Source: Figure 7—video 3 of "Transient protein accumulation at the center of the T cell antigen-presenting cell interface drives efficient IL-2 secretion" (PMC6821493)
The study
The authors film live primary mouse T cells meeting antigen-presenting cells (APCs). They alter where adaptor proteins sit by fusing them to extra protein domains, and ask how this relates to T cell activation.

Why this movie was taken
It is a representative example for one modified adaptor. A 5C.C7 TCR transgenic T cell expresses SLP-76 fused to the Vav1 SH3SH2SH3 domains and GFP. The APCs are CH27 B cell lymphoma cells, not GFP-labelled, loaded with 10 µM MCC peptide; antibodies against CD80 and CD86 (10 µg/ml) block CD28 costimulation. Top panel: differential interference contrast (DIC). Bottom panel: matching top-down maximum projection of the 3D GFP stack, in rainbow-like false colour (intensity increases from blue to red). Spinning disk confocal, 37°C, one acquisition every 20 s, played at two acquisitions per second; file frames therefore include repeats. No clock or scale bar is mentioned for the video.

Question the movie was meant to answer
Where in the T cell is the SLP-76 fusion protein before, during and after contact with an APC, and does its distribution change over time when costimulation is blocked?

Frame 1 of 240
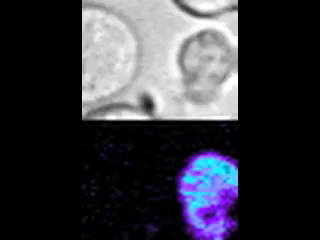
The T cell carrying the GFP-tagged SLP-76 fusion is still apart from the large, round, GFP-negative cell across the gap, which by its size is probably a CH27 B cell, and it shows no sign of a synapse with that cell. SLP-76 is a cytosolic scaffold. From other work, once the TCR recognises peptide–MHC, ZAP-70 phosphorylates LAT and SLP-76; Gads brings SLP-76 to LAT at the membrane, where it helps assemble Vav1, Itk and PLCγ1 to drive actin remodelling and calcium signalling. CD28 engagement normally strengthens this response and helps organise signalling proteins at the interface. Here CD80/CD86 blockade removes that input, while the added Vav1 SH3SH2SH3 domains give SLP-76 extra binding contacts that may change where it gathers and for how long.

For now the fusion is spread through the cell at low to intermediate levels, with no bright accumulation on the side facing the B cell. A dim, rounded area in the narrower end may be the nucleus. The T cell is elongated, which suggests a polarised, motile cell, but a single time point cannot say whether the narrower end leads or trails. Part of the cell also lies beyond the field, so this baseline for contact-driven recruitment is incomplete.

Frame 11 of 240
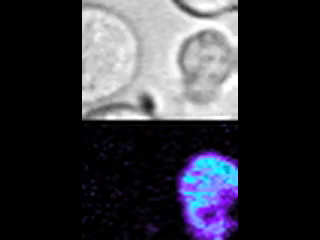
The T cell has not visibly changed: it has the same elongated outline, remains separated from the large B cell, and SLP-76 has the same patchy distribution with no build-up facing the gap. Even the fine GFP texture is identical. A living, motile T cell would be expected to shift at least slightly over 20 s, so these are almost certainly repeats of a single acquisition, with essentially no biological time passing. The lack of change therefore cannot tell us whether SLP-76 is stably placed or whether the cell has paused, and it says nothing yet about the effect of the Vav1 domains or of blocking costimulation. The pre-contact baseline still rests on one time point.

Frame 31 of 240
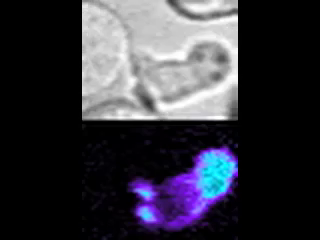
The T cell has crossed the gap and made contact with the B cell, apparently in just two new acquisitions (about 40 s). It first reoriented and pushed a thin protrusion toward the B cell, then stretched out and broadened its front against that cell's edge. Actin polymerisation probably drives this spreading, with TCR signalling perhaps already contributing. A broad, rounded rear now trails and holds the largest pool of SLP-76.

The fusion forms two separate patches at the T cell's front, with less between them. Only one reaches the B cell; the other lies beside a small dark body at the tip of a neighbouring cell. This could be early recruitment to LAT-containing complexes, but both patches are dimmer than the rear pool, and one is not at the B cell at all, so cytoplasm filling two protrusions is the simpler reading. The dim area behind the front is probably the nucleus, which would squeeze cytosolic SLP-76 rearward. The cells have touched; synaptic enrichment is not shown.

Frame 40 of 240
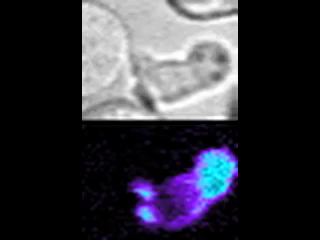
The T cell has not visibly changed: its front still meets the B cell, its rounded rear still trails, and the SLP-76 fusion keeps the same two patches at the front and the same large rear pool, down to the fine GFP texture. As before contact, these are almost certainly repeats of one acquisition, so essentially no biological time has passed. The persistence of the patches is therefore not evidence that SLP-76 is stably held at the interface, nor can it show an effect of the Vav1 domains or of blocked costimulation.

The two readings from the last note remain open. If TCR signalling is recruiting SLP-76 to LAT, signal at the B cell's edge should brighten relative to the rear pool in later acquisitions; if the patches are only cytoplasm filling two protrusions, they should follow cell shape as the contact spreads.

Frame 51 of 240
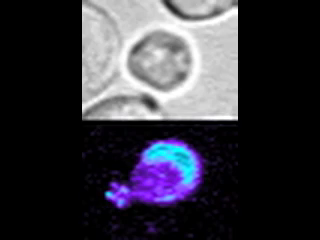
The T cell has pulled in its stretched body and rounded up within what is probably a single new acquisition, about 20 s. The broad front it held against the B cell is gone; the DIC plane now shows a clear margin between the two bodies. A narrow, lobed protrusion, visible only in the GFP projection, still reaches the B cell's edge. It probably lies out of the DIC focal plane, or moved between the two recordings, since the cell body also sits slightly differently in them. Actomyosin contraction probably drove the rounding. In other T cells, TCR-triggered calcium can stop migration and round the cell, but this could equally be partial retraction from an exploratory contact.

The two SLP-76 patches have not brightened or merged along an interface. Instead, small spots sit in the protrusion, while the main pool forms a crescent on the far side, around a dim region that is probably the nucleus. This favours cytoplasm following cell shape, although the spots are notable for so thin a process.

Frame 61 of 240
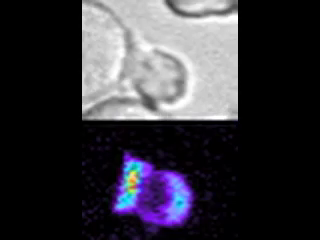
The T cell has now formed a broad, tight interface with the B cell, probably within one new acquisition (about 20 s), and SLP-76 is concentrating there. DIC shows the T cell front flattened and flared against the B cell, and actin polymerisation probably drove this spreading. The fusion fills a band along the interface, brightest near its middle and for the first time clearly exceeding the rear pool, which has shrunk and dimmed behind the probable nucleus.

A maximum projection does not add up thickness, so cytoplasm filling a flared front explains this poorly. Recruitment to phosphorylated LAT, perhaps reinforced by the Vav1 domains, is more likely. The band is deep, so some SLP-76 may sit in the actin-rich region behind the membrane.

This revises my leaning toward passive filling and retraction: the lobed protrusion probably preceded full coupling. Enrichment occurs here despite CD80/CD86 blockade; whether it lasts is unknown.

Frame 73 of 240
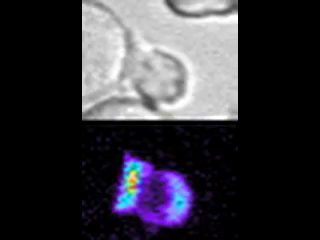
The T cell has not visibly changed: its flared front still grips the B cell, and the SLP-76 fusion keeps the same band along the interface, with the same central peak, dim probable nucleus and weaker rear crescent. The DIC outline and the fine GFP texture both match throughout, so these are almost certainly repeats of one acquisition.

The central enrichment therefore still rests on a single time point, and its apparent persistence says nothing about how firmly SLP-76 is held. From other work, SLP-76 can gather at the interface early and then disperse within minutes, and weak costimulation can shorten or reduce such gathering. Later acquisitions should show whether the band lasts, as the added Vav1 domains might allow, or fades back into the cytoplasm under CD80/CD86 blockade.

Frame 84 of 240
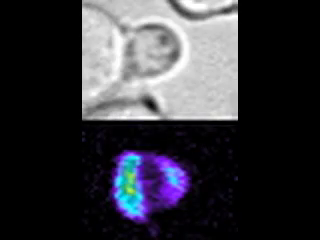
The T cell has drawn its body into a compact dome seated against the B cell, consolidating the coupling it made about 20 s earlier. The cell body has swung round behind a flat, full-width interface, with short feet still gripping at either end. Cortical tension probably rounded the cell while actin kept the contact spread, consistent with a TCR-driven stop in migration, though calcium is not measured here.

SLP-76 is still concentrated at the interface, so the enrichment now rests on two time points. Its band is about a quarter longer and also deeper, while its central peak has weakened, and the pool behind the probable nucleus is smaller and slightly dimmer. The fusion therefore seems to have spread across and behind the contact rather than dispersed to the rear. In 5C.C7 T cells on CH27 cells, unmodified SLP-76 likewise starts central and then fills a deep, actin-associated lamellum (PMC4523178, PMC4523204), so this may be that step, although actin is not labelled here. Persistence through 20 s of CD80/CD86 blockade is still too brief to credit to the Vav1 domains.

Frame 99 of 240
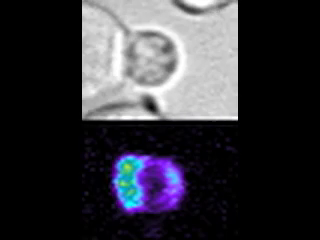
The T cell is tightening its hold on the B cell into a more compact couple. In one new acquisition (about 20 s), its dome rounds into a near-sphere and its flared lower edge draws in, so the SLP-76 band spans a slightly shorter contact. Actomyosin contraction probably trims the spread margins, while adhesion, perhaps through LFA-1, keeps the flat interface.

SLP-76 enrichment now rests on three time points, about 40 s since it appeared, and the contact is about twice as bright as the rear. The central ridge has broken into several foci of similar brightness, including one near the upper edge, while the rear remains a thin, dim crescent around the probable nucleus. The fusion has therefore redistributed within the interface, rather than returning to the rear. The foci could be LAT-based clusters, but the band is about a third as deep as the cell is long, which also fits an actin-rich lamellum. In earlier work with unmodified SLP-76, CD80/CD86 blockade cut this lamellal pattern at 40 s from 58% to 13% of couples (PMC4523178). A deep band here is thus notable, and the Vav1 domains may help form it, though one cell cannot show that; lasting retention still needs minutes.

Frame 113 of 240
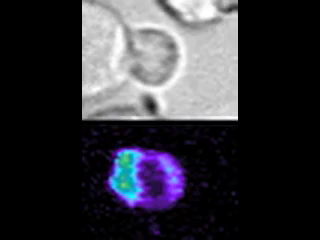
The T cell is reshaping its contact, with the flat interface of 20 s ago giving way to an angled one. A blunt bulge now pushes toward the B cell in the lower half of the contact, while the margin below it slopes back and the upper contact follows the B cell's edge. Local actin polymerisation probably drives the bulge as the synapse remodels, although the B cell pushing or shifting could also bend the interface.

SLP-76 stays concentrated along the contact for a fourth time point, about 60 s since it first appeared, and fills the bulge. Its foci have merged into two broader, slightly dimmer areas, one near the upper edge and one behind the bulge. The rear crescent has not brightened, and the contact remains about twice as bright, so the fusion is probably spreading within the interface pool. Images 20 s apart cannot follow individual clusters, so the change in foci does not separate LAT complexes from an actin-rich zone. Part of the band now overlies the B cell's edge in DIC, so some of its apparent depth probably comes from the T cell spreading over or under that cell. Lasting retention under blockade remains untested.

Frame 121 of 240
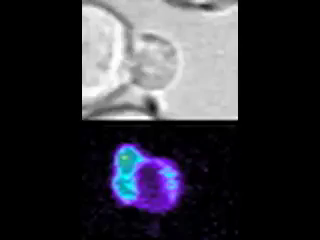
The T cell is extending its contact sideways along the B cell in one new acquisition (nominally 20 s), while its body stays rounded. The upper end of the interface now forms a lobe reaching past the body's shoulder, and the lower bulge has flattened. Local actin polymerisation probably drives the lobe. The DIC plane shows a gap where the GFP lobe lies, so that part probably spreads over or under the B cell's edge; DIC focus has also changed.

SLP-76 remains enriched at the contact for a fifth time point, about 80 s after it appeared, but now favours the upper lobe, with one small focus there, while the lower half has dimmed. This fits SLP-76 associating with the shifting actin-rich front, or LAT complexes forming at the newer contact. Two small rear patches look slightly more distinct, so minor loss to the cytoplasm is possible, but the interface still dominates. Retention under blockade continues, though weakening, and minutes-long persistence remains unproven.

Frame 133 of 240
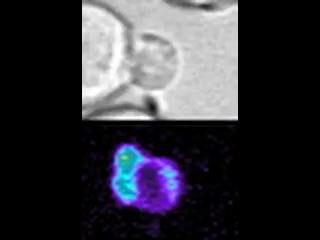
The T cell has not visibly changed: its rounded body still sits against the B cell, and the SLP-76 fusion keeps the same interface pool, with its small focus in the upper lobe, a dimmer lower half and two weak rear patches. The DIC outline and fine GFP texture both match throughout, so these are almost certainly repeats of the acquisition already described, with essentially no biological time passing.

Interface enrichment therefore still rests on five time points, about 80 s, and the unchanged lobe and focus are not evidence of a stabilised contact or a lasting LAT-based cluster. The next acquisition should be informative. If SLP-76 follows the actin-rich front, its peak should move as the lobe moves; if it is starting to leave the synapse under CD80/CD86 blockade, the rear patches should gain while the whole interface dims.

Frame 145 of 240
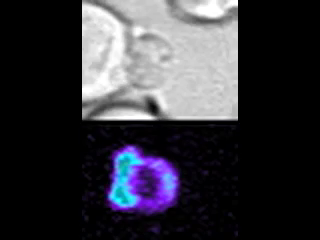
The T cell is now spreading the other end of its contact. In one new acquisition (about 20 s), the lower margin flares along the B cell, while the upper lobe narrows to a dim cap. The flare overlaps a faint rounded profile at the B cell's edge in DIC, so the T cell is probably pushing a protrusion over, under or into that edge, driven by local actin polymerisation.

SLP-76 remains enriched at the interface for a sixth time point, about 100 s after it appeared. Its upper focus has gone, and the pool is now more evenly shared between the two ends, with a narrower, weaker middle. This shift with the flare supports association with an actin-rich margin more than a fixed central cluster, though new LAT complexes could also form there.

The rear patches have blended into a diffuse arc without clearly brightening, and the nuclear surround looks only slightly fuller. Some SLP-76 may be leaking back, but wholesale dispersal under CD80/CD86 blockade is not seen.

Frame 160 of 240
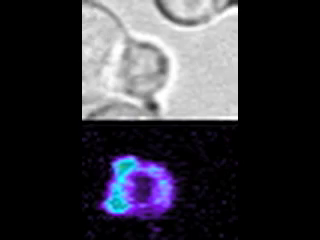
The T cell keeps its grip on the B cell while concentrating SLP-76 at the two ends of the contact. In one new acquisition (nominally 20 s), the upper cap is drawn into a compact wedge with a small, brighter focus, and the lower flare narrows to a point along the B cell. Between them the pool is thinner and weaker. Actin-driven protrusion at the contact margins probably shapes these ends. The pattern could be a peripheral ring seen from the side, as expected if SLP-76 associates with a marginal actin zone, but only a face-on view would show this. DIC now shows a closely seated dome, though the focus has shifted, so tighter adhesion cannot be inferred.

SLP-76 enrichment reaches a seventh time point, about 120 s after it appeared. Patches along the rear and upper shoulder are slightly more distinct around the probable nucleus, so some fusion may be returning to the cytoplasm. Because the ends have not dimmed, this looks like partial redistribution, with retention continuing despite CD80/CD86 blockade.

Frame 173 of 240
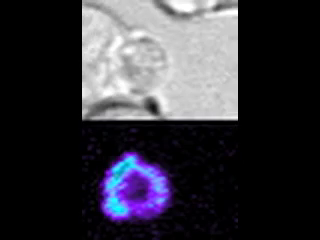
The T cell is now sharing SLP-76 more evenly between the contact and the rest of its cytoplasm, the clearest sign so far that synaptic enrichment is weakening. In what is probably one new acquisition (about 20 s), the small upper focus disappears and both ends of the contact dim, while the rear and upper shoulder brighten slightly into a nearly continuous ring around the probable nucleus. Bleaching alone would not brighten the rear, so some fusion has probably left the interface, perhaps as LAT-based binding or the actin-rich zone shrinks; cell rotation could add to the change.

The T cell has also drawn in its flared margins, probably through cortical tension. Its contact side bows outward and the nuclear region looks rounder, leaving a thinner SLP-76 band. The end accumulations were therefore transient, not a stable peripheral ring. Enrichment persists at an eighth time point, about 140 s after it appeared, strongest along the upper contact, so its decline under CD80/CD86 blockade is partial.

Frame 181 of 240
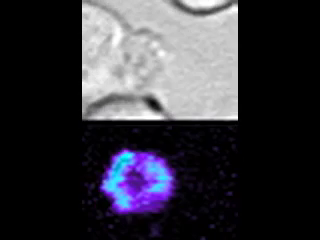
The T cell is building a larger cytoplasmic SLP-76 pool at its rear while holding a weaker one along the contact, so synaptic enrichment continues to lessen. In one new acquisition (about 20 s), the rear pool broadens and brightens to approach much of the interface. The shoulder between them dims, and the probable nuclear region shrinks and shifts toward the B cell. Some fusion may have left the synapse, but nuclear repositioning or cell rotation could also pack cytoplasm rearward; the shoulder's loss suggests that not all the gain comes from the contact.

The contact is also remodelling: its middle pushes out as a small point while the lower end draws back and loses SLP-76, probably through local actin protrusion and margin retraction. The upper contact still holds the strongest signal. Enrichment therefore reaches a ninth time point, about 160 s after it appeared, but is now partial and uneven under CD80/CD86 blockade. The nearly continuous ring I described was transient.

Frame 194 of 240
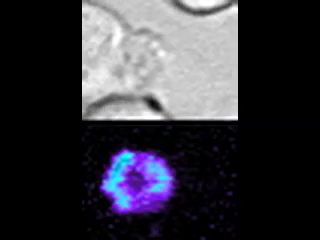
The T cell has not visibly changed: its rounded body still sits against the B cell, and the SLP-76 fusion keeps the same uneven contact pool, strongest along the upper contact, and the same broad rear pool. The DIC outline and fine GFP texture both match, so these are almost certainly repeats of the acquisition already described, with essentially no biological time passing.

Partial enrichment therefore still rests on nine time points, about 160 s, and the near balance between contact and rear has not been shown to be a steady state. The cause of the rear gain also stays open. If SLP-76 is leaving the synapse under CD80/CD86 blockade, later acquisitions should show the contact fading further while the cytoplasm evens out; if nuclear repositioning or cell rotation packed cytoplasm rearward, the rear pool should shift or shrink as the nucleus moves, without a matching loss at the contact.

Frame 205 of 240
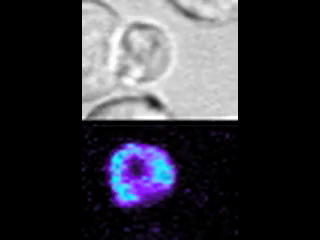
The T cell has smoothed its contact and now holds about as much SLP-76 at its rear as along the B cell, so preferential synaptic enrichment is no longer clear. In one new acquisition (nominally 20 s, about 180 s after enrichment appeared), the small point pulls back and the contact flattens, probably through local actin disassembly and cortical tension. DIC now shows a rounded body beside the B cell, but a focus change accounts for much of its new sharpness, and the bright line between them need not mean detachment.

The fusion forms a thin, fairly even rim along the contact and upper shoulder, while the rear pool becomes compact and brighter. The upper contact, until now the strongest part, has dimmed to match the rest, and the lower end has regained a little, so the last local bias within the interface is lost as the rear gains. Some of the rear gain may be fusion released from the upper contact. The probable nucleus has also shifted toward the upper contact, so cytoplasm packing behind it, or cell rotation, probably contributes. From other work, the nucleus of coupled T cells moves closer to the interface with time (PMC4523204). Some SLP-76 may still be bound at the contact.

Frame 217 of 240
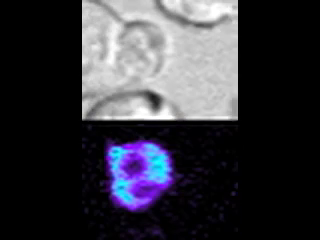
The T cell is reshaping around its contact while its SLP-76 is no longer preferentially at the synapse. In one new acquisition (nominally 20 s, about 200 s after enrichment first appeared), the rear pool spreads up toward the shoulder and now matches or slightly exceeds the contact in brightness. The contact rim divides into an upper corner and a lower patch, with a weaker, slightly indented stretch between them, and the shoulder dims just behind the upper corner. The contact as a whole has not lost brightness, so this looks like rearrangement rather than a further release of fusion; the two remaining patches could still be bound SLP-76 or simply cytoplasm.

The lower end also rounds out into a lobe, probably through local actin protrusion. A band of cytoplasmic signal now separates two dim areas, which could reflect an indented or rotated nucleus, so cytoplasmic packing probably contributes to the larger rear pool. In DIC the T cell's outline meets the B cell's upper edge, supporting continued attachment.

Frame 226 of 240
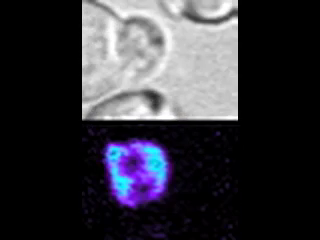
The T cell is straightening its face against the B cell while SLP-76 settles into a fairly balanced rim around the cell, with no return of preferential synaptic enrichment. In one new acquisition (nominally 20 s, about 220 s after enrichment appeared), the indentation between the two contact patches fills out, probably as cortical actin remodels, and the lower lobe draws in to a narrow tip. A thin strip of fusion now links the patches.

The rear pool narrows and extends down the back of the cell, where the lower rear margin has rounded outward. The contact shows no matching loss, so cytoplasm moving around a shifting nucleus explains this better than continued release from the synapse. The band between the two dim areas has weakened, favouring a single indented nucleus, although another organelle could exclude the fusion too. The T cell remains seated on the B cell in DIC, so synaptic enrichment has faded under CD80/CD86 blockade without the couple separating.

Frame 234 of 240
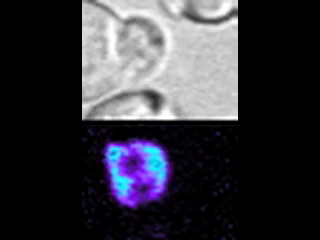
The T cell has not visibly changed: it still sits against the B cell, and the SLP-76 fusion keeps the same balanced rim, with two linked contact patches, a rear pool of similar strength and the same dim, probably nuclear, areas. The DIC outline and fine GFP texture both match, so these are almost certainly repeats of one acquisition, with essentially no biological time passing.

The loss of preferential synaptic enrichment therefore still rests on three time points, about 180 to 220 s after enrichment appeared, and this hold does not show that the balance is stable. In this cell, SLP-76 gathered at the interface within tens of seconds of tight coupling and evened out over about three minutes, while the couple persisted. Without a costimulated cell or unmodified SLP-76 for comparison, that time course cannot be assigned to CD80/CD86 blockade or to the Vav1 domains.

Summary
T cell activation depends on scaffolds such as SLP-76, which from other work joins phosphorylated LAT after TCR recognition of peptide–MHC and helps drive actin remodelling and calcium signalling. The T cell starts separate from the probable CH27 B cell, with the SLP-76 fusion distributed through its cytoplasm (frame 1). It reaches the B cell within about 40 s (frame 31), rounds up while keeping a thin protrusion there (frame 51), then couples broadly about 20 s later (frame 61).

At that first tight coupling, the fusion forms a band with a bright centre, and the contact goes from dimmer than the rear to almost twice as bright. Over the next 20–60 s the cell becomes compact and the band loses its central peak, lengthens and deepens, at about twice the rear level (frames 84–113). The bias eases to about 1.7-fold by 80–120 s (frames 121–160), 1.3-fold at 140 s (frame 173) and 1.1-fold at 160 s (frame 181). From about 180 s contact and rear match (frames 205–234). The couple persists to the end. Times are nominal, counted at 20 s per acquisition, and ratios are estimates read back from the false-colour scale.

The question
The movie answers partly. Before contact, SLP-76 is cytosolic without preferential accumulation toward the B cell (frame 1, cell partly out of field). First touch brings no convincing enrichment (frames 31, 51). Tight coupling brings clear, central accumulation (frame 61), which becomes broader and deep (frames 84–113), then weights the contact's ends (frames 121–160), then partial (frames 173–181). By frames 205–234, contact and rear are balanced. Its distribution therefore does change over time under CD80/CD86 blockade, with enrichment strongest in the first minute and faded within about three. A companion cell with unmodified SLP-76 and intact costimulation also peaked early and lost most of its bias over about four minutes, so fading alone need not be an effect of blockade. After contact, meaning separation, is never seen. Single cells cannot show what blockade or the Vav1 domains cause.

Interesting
1. The T cell rounds up between first touch and firm coupling (frames 31–61), without clear SLP-76 enrichment. This may be probing, or an early TCR-triggered contraction. Confidence is moderate for the sequence and low for the cause. Image calcium and F-actin every few seconds, with and without MCC peptide.

2. SLP-76 goes from a central peak to a deep band about a third as deep as the cell is long (frames 61–113). In the same cell system, unmodified SLP-76 enters a deep actin-associated lamellum for about three minutes (PMC4523204), and CD80/CD86 blockade cuts that pattern at 40 s from 58% to 13% of couples (PMC4523178). This cell may therefore show the Vav1 domains restoring a placement that blockade usually removes. Part of the depth probably comes from the T cell overlapping the B cell's edge. Confidence is high for the spread and low for the cause. Score many couples of each kind, co-image F-actin and LAT, and view the interface face-on.

3. The contact loses most of its brightness before the rear gains much (frames 113–173); the rear then brightens as the upper contact dims and the probable nucleus shifts toward the contact (frames 173–205). Release from the synapse and repacking of cytoplasm by the nucleus may both contribute, so contact-to-rear ratios alone could misstate release. Confidence is moderate. Add a nuclear label and a free cytosolic fluorophore, and measure summed three-dimensional signal and photobleaching recovery.

